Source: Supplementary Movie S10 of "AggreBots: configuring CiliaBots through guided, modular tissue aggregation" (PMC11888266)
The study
The authors grow small tissues with motile cilia on their outer surface from human airway basal stem cells. Spheroids (CiliaBot building blocks, CBBs) are joined while immature into larger tissues, AggreBots, of chosen shape. CBBs come from non-diseased donors (ND) or from cells with CCDC39 mutations, whose cilia are immotile.

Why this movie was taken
It is the all-ND example of the rod-shaped AggreBot, made from two ND CBBs, for comparison with a hybrid rod. The mature tissue (21–28 days) is free in a flat-bottom 96-well plate and filmed by transmitted light at 5 frames per second; there is no fluorescent marker. Left: the recording. Right: the same view with a computed overlay: a grey line for the centroid's path and green segments for the major axis, drawn every 30 s of video. Green denotes motile cilia. Playback speed and CBB age at pairing are not stated; no clock or scale bar is printed. The blurred dark spot and small speck are not identified.

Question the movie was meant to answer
How, if at all, do the position and orientation of this all-ND rod-shaped AggreBot change over time?

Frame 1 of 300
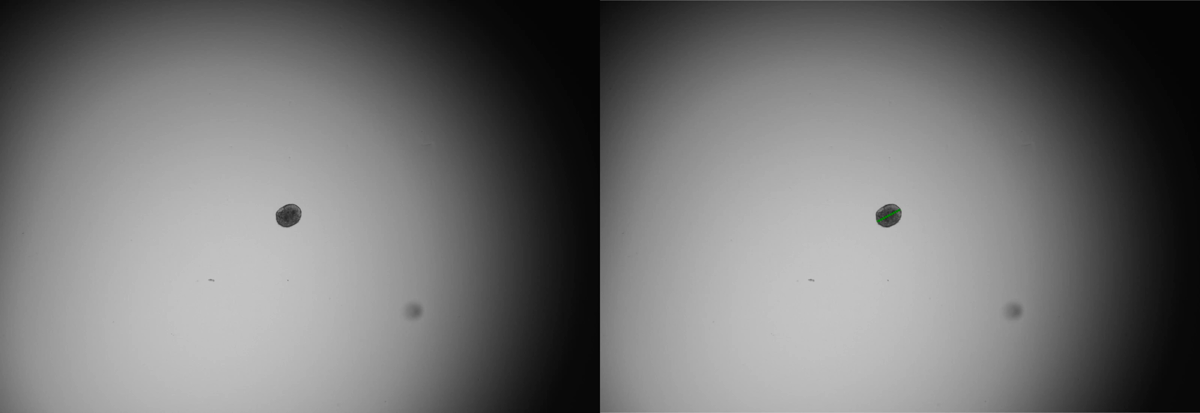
This tissue is an airway epithelium turned outward: two spheroids grown from non-diseased basal stem cells were joined while immature, and multiciliated cells then differentiated on the outer surface. In such cells, dynein arms slide the microtubule doublets of each axoneme past one another, and regulatory structures, including the CCDC39-dependent ruler, convert sliding into a repeating bend. In the airway this stroke moves mucus; on a free tissue, the fluid pushes back and the tissue itself moves. Because a few micrometres of cilium work at negligible inertia, movement lasts only while cilia beat, and its form depends on how their forces add up: a net force carries the body along, while an imbalance across it adds a torque that turns it. Both building blocks here should have motile cilia, so the movie asks what path and turning an unpatterned propulsive surface gives.

At the start the tissue is compact, with a smooth, continuous edge and a dense, mottled interior that blocks light. No seam between the two spheroids is evident, consistent with thorough fusion. Its outline is only slightly longer than wide, so the rod has probably rounded up, or is being viewed partly end-on. Individual cilia are not resolved, and one frame cannot show whether they are beating.

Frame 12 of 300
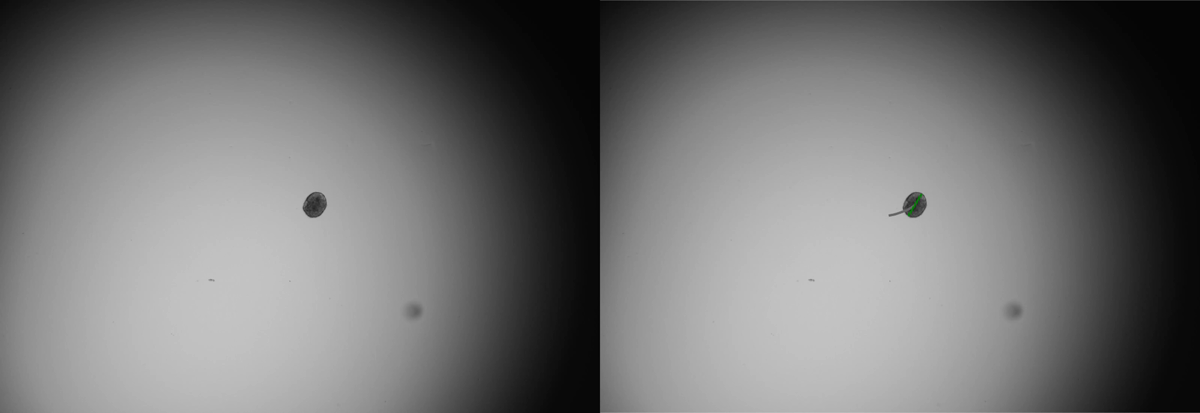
The tissue is swimming, so enough of its surface cilia are probably beating for their forces not to cancel. It travels about one body length at a fairly steady pace while its long axis turns counterclockwise by roughly 30 degrees. The outline barely changes, so the epithelium moves as a rigid body and does not crawl by deforming. The larger speck keeps its place, which argues against a shifting stage. The blurred spot cannot test this, because it lies at the same place in other movies from the study and is probably a mark in the optics. A nearby tiny particle creeps by less than a tenth of a body length, so bulk flow cannot be what carries the tissue, though a weak flow is possible.

The path bends the same way as the body turns, by a similar amount. That is what a net ciliary force fixed in the tissue's own frame would produce: thrust swings round with the body, while a small torque keeps rotating it. Such a torque could come from uneven cilia coverage, beat direction or strength around the surface, or from drag against the well floor; the frames cannot separate these. If the imbalance persists, the tissue should trace an arc or loop.

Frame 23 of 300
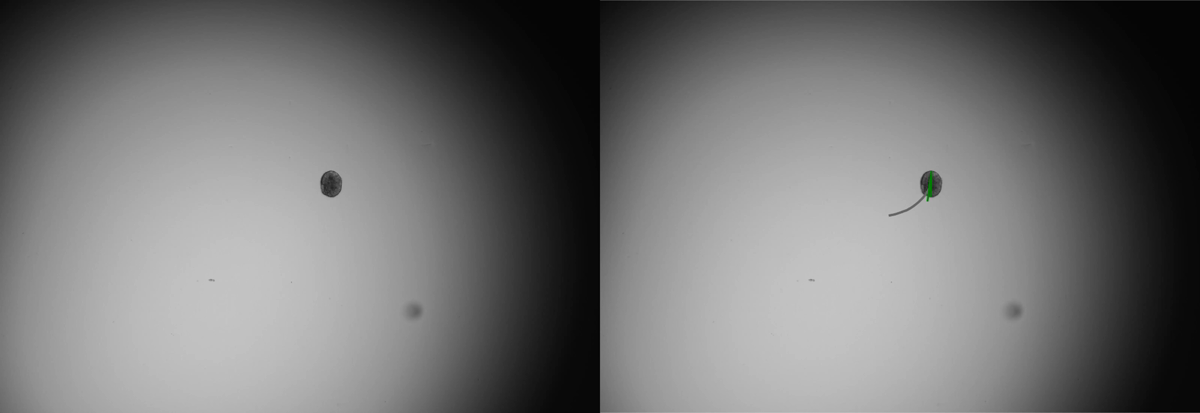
The cilia are still driving the tissue at much the same pace, about one more body length, and the long axis has turned roughly another 30 degrees counterclockwise. The path bends by a similar amount, so the predicted arc is forming and the same imbalance of ciliary forces probably persists. If it holds, the tissue should circle with a radius of about two body lengths.

The heading also keeps a fairly constant angle to the long axis, pointing obliquely to it. Drag on a body this nearly round differs little between directions, so the obliqueness probably reflects where cilia are dense or how their beats are aligned more than the rod's shape. That fits a surface where no domain was deliberately left immotile.

The pale edge patch and flattened corner swing round with the outline while the mottling stays recognisable, so the tissue mainly pivots in the viewing plane, without obvious rolling. Beating itself remains inferred from this motion.

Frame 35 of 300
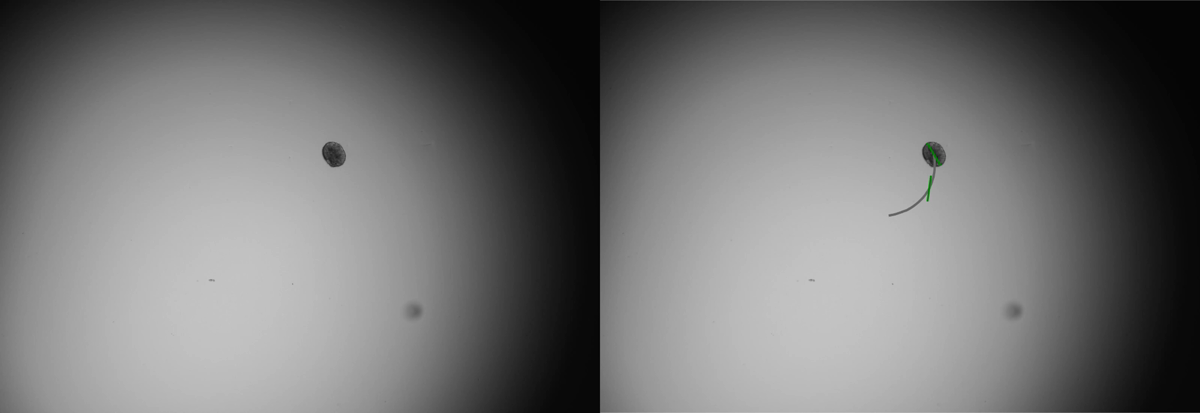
The surface cilia hold the tissue on the same arc: it swims about 1.1 body lengths at an even pace while heading and long axis each swing roughly another 32 degrees counterclockwise. The traced path now covers close to a quarter circle in about three body lengths, supporting the earlier radius estimate of roughly two. The heading still lies obliquely to the long axis at a similar angle, as expected if net thrust and torque are fixed in the tissue's frame.

In other human airway epithelia, cilia beat around ten times per second (PMC8469815), too fast to follow at 5 frames per second, and basal-body orientation sets each stroke's direction. The smooth motion therefore probably averages many beats across many multiciliated cells, with a stable surface pattern biasing the sum. The same flattened edge stays in view as the outline turns, so the tissue still shows no clear roll that would redirect this bias.

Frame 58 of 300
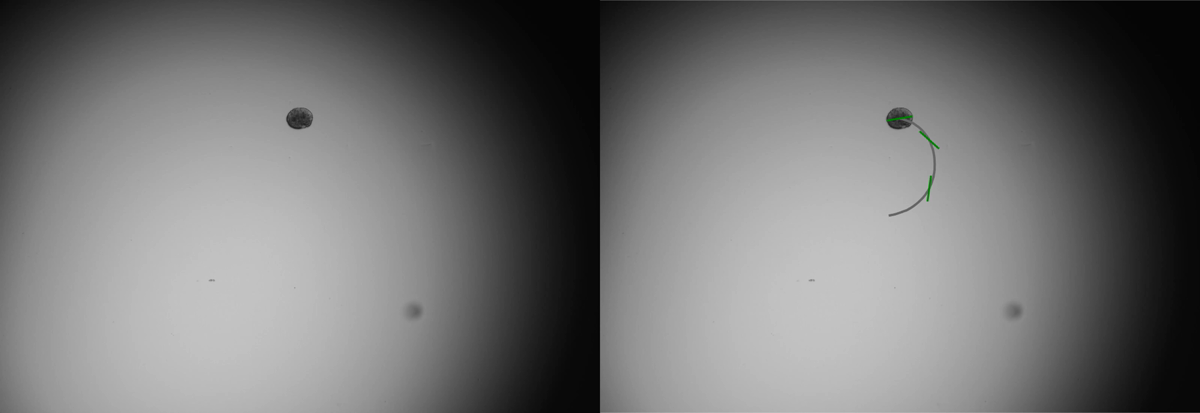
The tissue's cilia keep propelling and turning it together. It swims about two more body lengths while its long axis swings roughly 60 degrees and its heading slightly more, near 70 degrees, counterclockwise. The path is now nearly a half circle, with a radius a little under two body lengths, close to the prediction.

This large change of heading also tests the cause. If a current or a tilted well floor were carrying the tissue, its motion would keep one fixed direction. Instead it swims on as it turns from crossing the well to heading almost the opposite way, and loses only about 10% of its speed. The turning bias therefore most likely belongs to the tissue: a lasting asymmetry in where multiciliated cells sit or how their basal bodies are oriented. The small slowing still leaves room for a weak push against the new heading. Two motile building blocks evidently do not cancel each other's thrust, though the frames cannot show how much each contributes.

The heading stays oblique to the long axis by a similar modest angle, and the outline remains compact, so the tissue still swims as a rigid body.

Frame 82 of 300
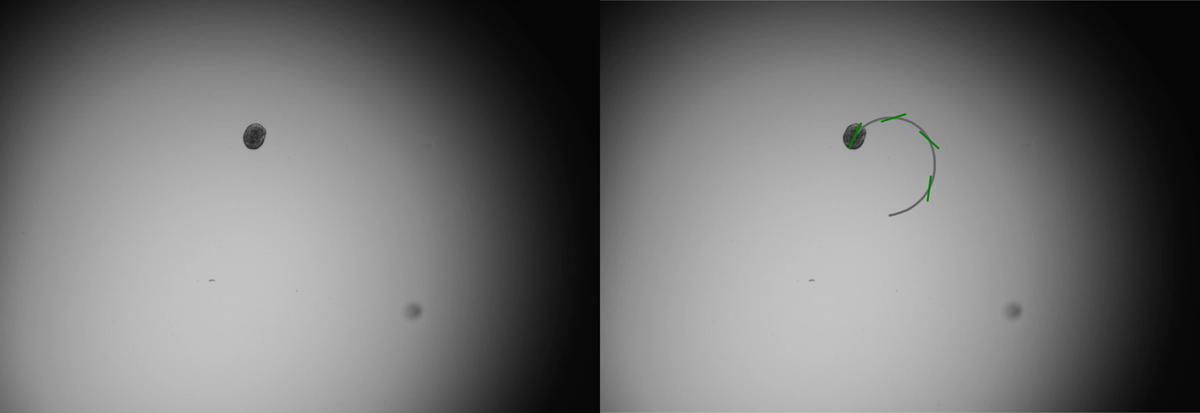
The cilia carry the tissue past the half-circle and back toward the side of the well it started from. It covers just under two body lengths while its long axis turns about 63 degrees counterclockwise and its heading follows by a similar amount. The path is bending slightly more tightly, at a radius nearer 1.7 body lengths.

Forward speed has eased to about 15% below that of the early arc, but turning has not: the long axis rotates as fast as over the last interval. A drop in beat frequency or coordination across the whole surface, or greater drag near the floor, should lower both, so neither explains this well. A more likely reading is that a weak push fixed in the well, such as slow drift, now opposes the heading. It would slow the tissue without touching its rotation, and would also fit the smaller angle now seen between heading and long axis, about 12 degrees against about 20 before. A selective change in ciliary thrust remains possible.

The flattened edge and pale patch rotate with the outline, so the tissue still pivots without visible rolling.

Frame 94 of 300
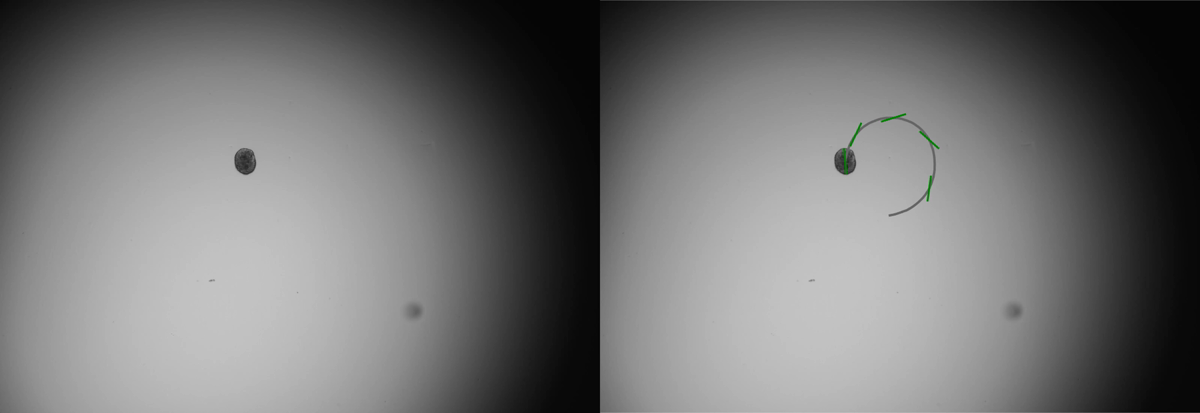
The surface cilia keep the tissue on its counterclockwise arc, and the slowing I suspected has not continued. It swims about one more body length at an even pace while heading and long axis each turn roughly 25–30 degrees, matching the recent rates. A progressive loss of beating, such as failing energy supply, would have slowed it further, so ciliary drive looks sustained.

The axis marks, drawn every 30 s, put one body length at very roughly 18 s. If these cilia beat near the ten times per second known from other airway epithelia, that is close to 200 strokes. Each cycle probably advances the tissue by well under one percent of its length, with much of the thrust perhaps cancelled by cilia pushing in other directions.

Heading has now turned through about two-thirds of a loop at a similar radius. The pale edge patch stays in view, so the surface pattern still acts in one plane.

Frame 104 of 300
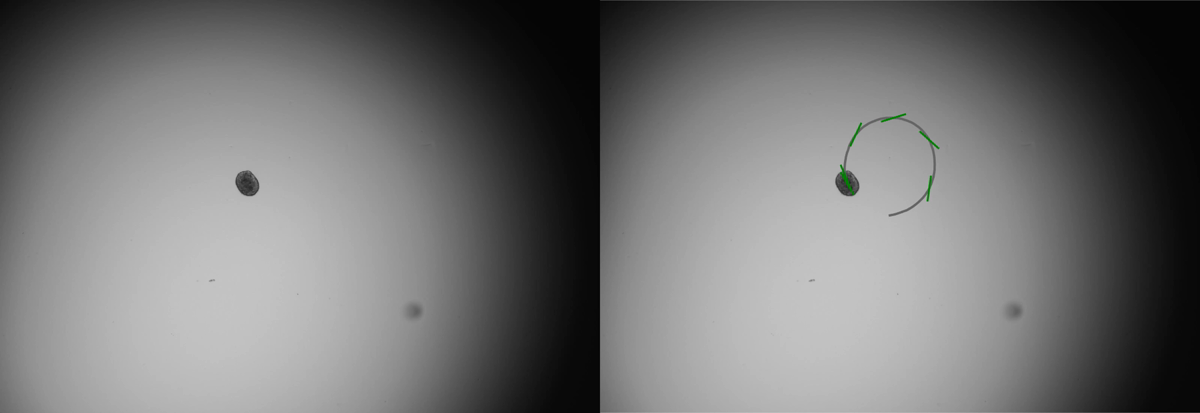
The surface cilia drive the tissue past three-quarters of its loop without a visible pause. It swims a little under one body length at an even pace, while its long axis turns about 25 degrees counterclockwise and its heading follows by a similar amount. It is no longer moving away from its starting side but is bending back toward the start of its track. The near-complete track makes the radius nearer 1.7 body lengths, a slight correction to my earlier two.

This regularity says something about control. *Paramecium* can reverse its beat and so change direction abruptly. Airway cilia are not known to do this, because each stroke's direction is set by a basal foot anchored to the apical cytoskeleton. The absence of swerves fits such a fixed layout, although steering is not tested here. The long axis still turns slightly ahead of the heading, and the mottling pivots with the outline, so the same surface pattern is probably still in play.

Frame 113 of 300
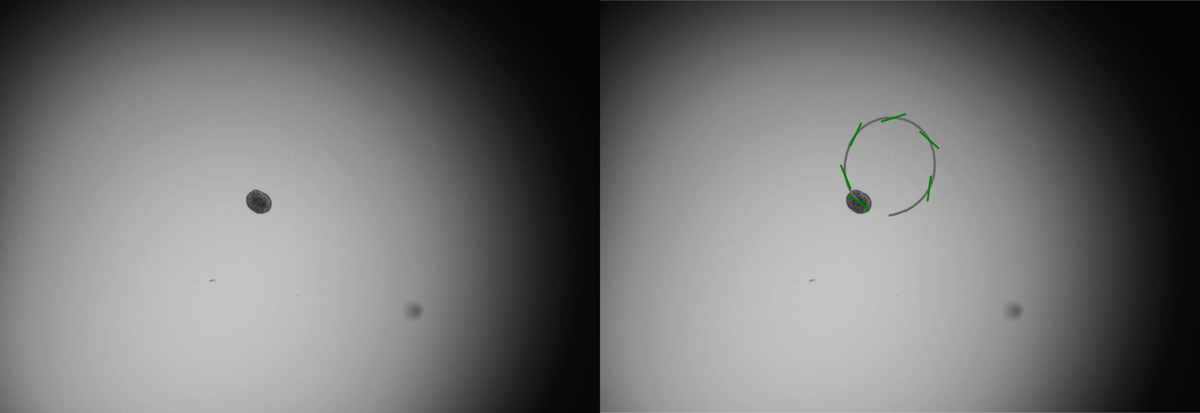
The surface cilia keep swimming and turning the tissue together as it approaches the start of its track. It covers about 0.8 body length at an even pace while its long axis turns roughly 25 degrees counterclockwise. The heading keeps bending the same way, with the axis still modestly ahead. A small bump on the margin swings round with the outline, which again supports pivoting as a rigid body.

The tight loop needs only a modest imbalance. With a radius just under two body lengths, the tissue's outer flank moves about a quarter faster than its center and the inner flank about a quarter slower. Both flanks could therefore carry beating cilia, with coverage or alignment slightly uneven. In other airway epithelia, planar polarity proteins align basal bodies across neighboring cells; here alignment is probably patchy, leaving such a bias. If thrust and torque hold, the tissue should pass close to its starting point; a steady current would instead offset the loop.

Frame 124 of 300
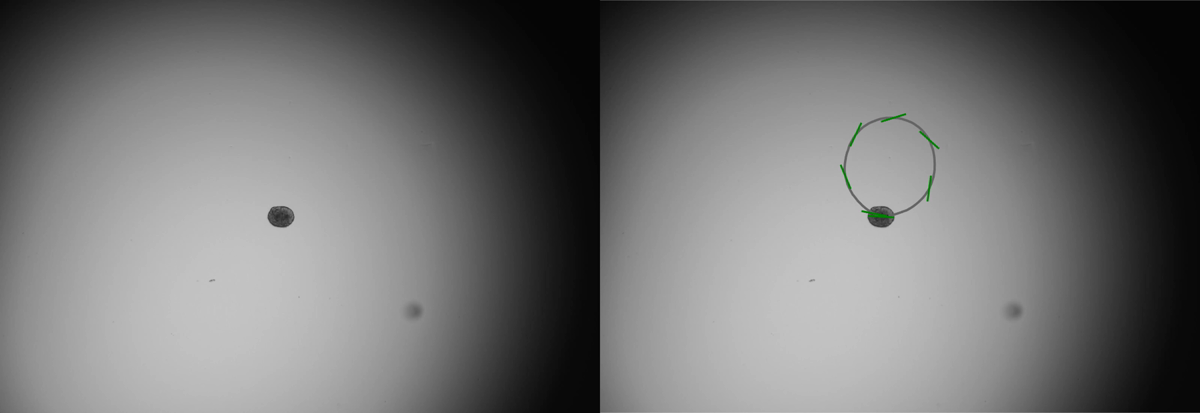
The cilia have brought the tissue back to its starting point, so the predicted loop is closed in position. It swims about one more body length at an even pace while its long axis turns roughly another 30 degrees counterclockwise, leaving the axis about 15 degrees ahead of its heading. Its body now covers the start of the track, and its center is about a third of a body length short of that point. Its orientation has not quite come round: the long axis has turned about 330 degrees in all, so the tissue returns heading about 30 degrees outward of its original course.

Sideways, the new path meets the old within a small fraction of a body length, so any steady drift across this heading must be slow. This strengthens the case that the turning comes from the tissue's own ciliary asymmetry. Returning before the rotation is complete does, however, mean the path is not a perfect circle fixed in place.

The axis marks put one circuit at slightly over three minutes. At a beat near ten per second, that would be about 2,000 strokes per cilium, so the surface bias has outlasted many beat cycles. This probably reflects where multiciliated cells sit and how their basal bodies are anchored. A second lap would test whether it lasts longer.

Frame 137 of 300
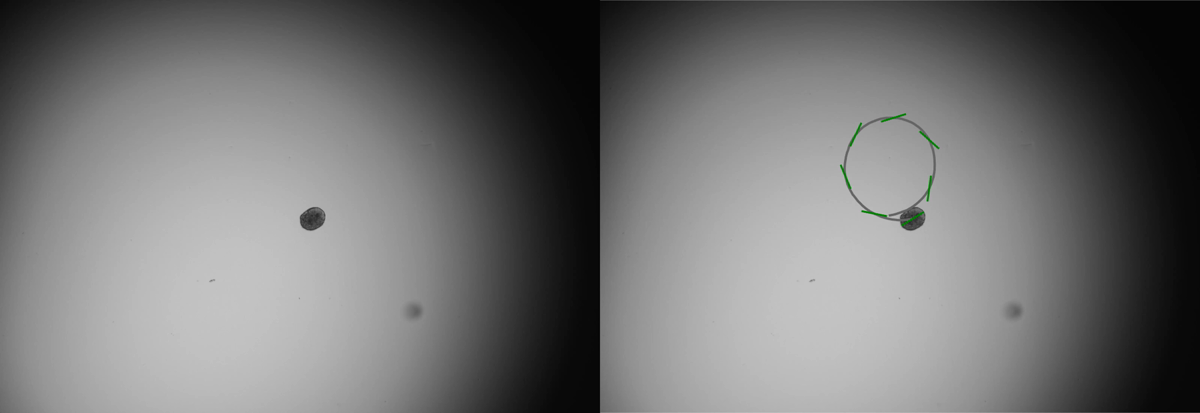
The same surface cilia now carry the tissue into a second lap, still turning it counterclockwise, so the propulsive bias has outlasted one full circuit. It swims about 1.2 body lengths at an even pace while its long axis turns about 35 degrees, completing its first full rotation after about 3.4 minutes. Its heading bends from about 30 degrees outward of the old track to about 15 degrees outward, so the two paths are still separating.

The second lap does not retrace the first: the tissue's center now runs about a third of a body length outside the old track. Spread over roughly 11 body lengths of travel, this offset is only about 3%. A slight fall in torque relative to thrust, as small changes in beating among patches of cilia could cause, would widen the curve this much; a faint current or uneven drag at the floor could instead shift the whole loop. The rest of this lap should separate a wider circle from a displaced one.

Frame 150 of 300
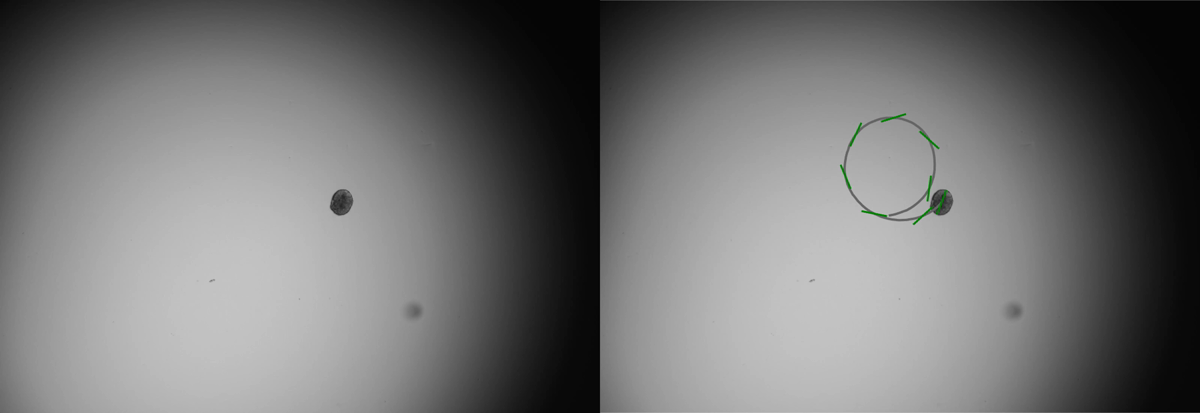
The surface cilia keep driving and turning the tissue through its second lap, but its path is separating further from the first. It swims about 1.25 body lengths at an even pace while its long axis and heading each turn a little under 40 degrees counterclockwise, with the axis still ahead. The flattened rear corner swings round with the outline, so the tissue still pivots as a rigid body.

The gap to the old track has grown from about a third to roughly two-thirds of a body length. That does not yet require weaker torque, because two equal circles shifted sideways also diverge as the heading turns across the shift. The turning per distance is close to the first lap's or slightly gentler, within measurement error. A steady ciliary imbalance plus slow drift, or a small fall in torque relative to thrust as beating varies among patches, both remain possible. The far side should distinguish them: a displaced circle would cross inside the old track, and a wider one would stay outside.

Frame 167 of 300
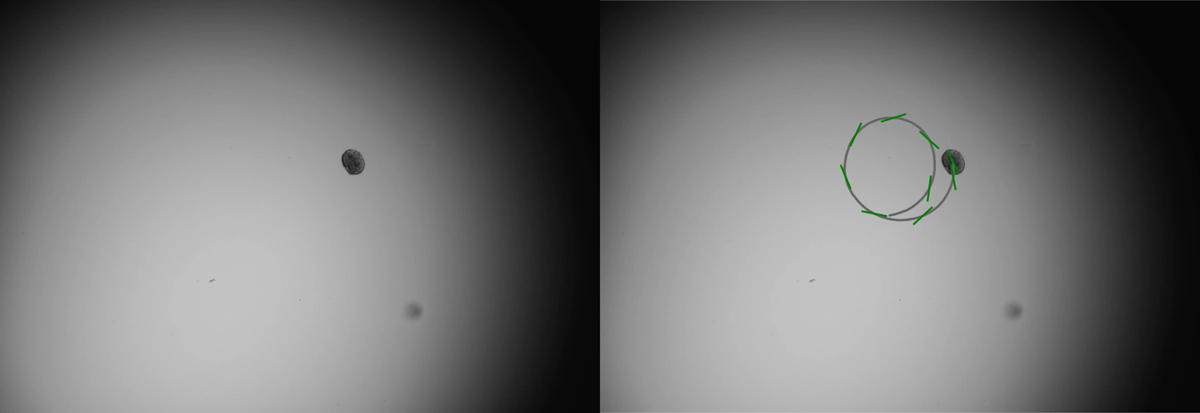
The cilia keep thrust and torque coupled through the outer side of the second lap. The tissue swims about 1.5 body lengths at close to its earlier pace while its long axis and heading each turn roughly 50 degrees counterclockwise, the axis still modestly ahead. The flattened rear edge swings with the outline, so the surface pattern still acts in one plane.

The gap to the old track has stopped growing, at about 0.7 body length, because the heading is now almost parallel to the first lap's. Turning per distance implies a radius of 1.8 to 1.9 body lengths, against about 1.7 for the first lap. From where the laps diverged, that small difference alone should open a smaller gap by now, so a shift of the loop probably contributes. Slow drift could shift it, but so could a brief weakening of ciliary torque as the first lap ended, leaving a similar circle displaced. The far side remains the test.

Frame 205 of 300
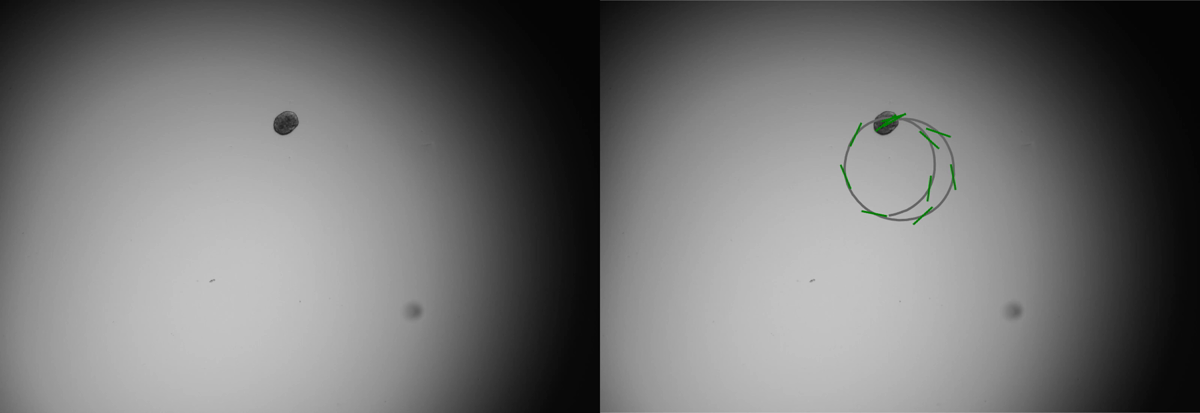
The surface cilia carry the tissue a quarter turn further round its second lap at close to its earlier pace: it swims about 3.3 body lengths while its long axis turns about 95 degrees and its heading about 105 degrees counterclockwise, the axis still slightly ahead. The small bump and flattened edge swing round with the outline, so the same ciliary surface keeps working in one plane.

The gap to the old track, about 0.7 body length, has now closed, and the tissue's center lies about a fifth of a body length inside it. Progressively weaker torque alone should have kept the path outside, so this favors a sideways-displaced loop. The radius, near 1.8 body lengths, may still be marginally wider than before. A drift of only a few percent of swimming speed would suffice, as would a brief dip in torque between laps, for example from patches of cilia beating slightly less together. Continued drift should place the coming side clearly inside.

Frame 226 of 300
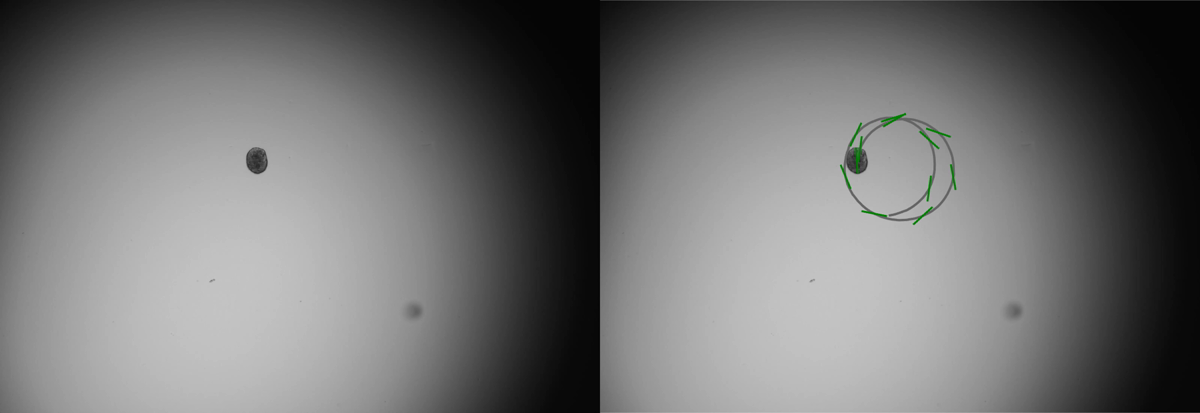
The surface cilia carry the tissue inside its first track, as predicted for a sideways-displaced loop. It swims about 1.8 body lengths at its earlier pace while its long axis and heading each turn roughly 60 degrees counterclockwise, and its center now runs about 0.4 body length inside the old path.

The second lap is therefore shifted toward the side where the laps first separated, by about 0.6 body length, as well as perhaps slightly wider. Steady drift at around 5% of swimming speed could explain most of this, including some of the apparent change in radius, since drift narrows one half-turn and widens the next. A brief dip in ciliary torque remains possible. The surroundings give a mixed signal: a tiny particle near the loop has crept about 0.9 body length since the start, so fluid or sediment does move weakly here, but it went roughly 50 degrees away from the direction of the loop's shift and is now almost still. The flattened flank pivots with the body, so the main turning bias still travels with the ciliated surface.

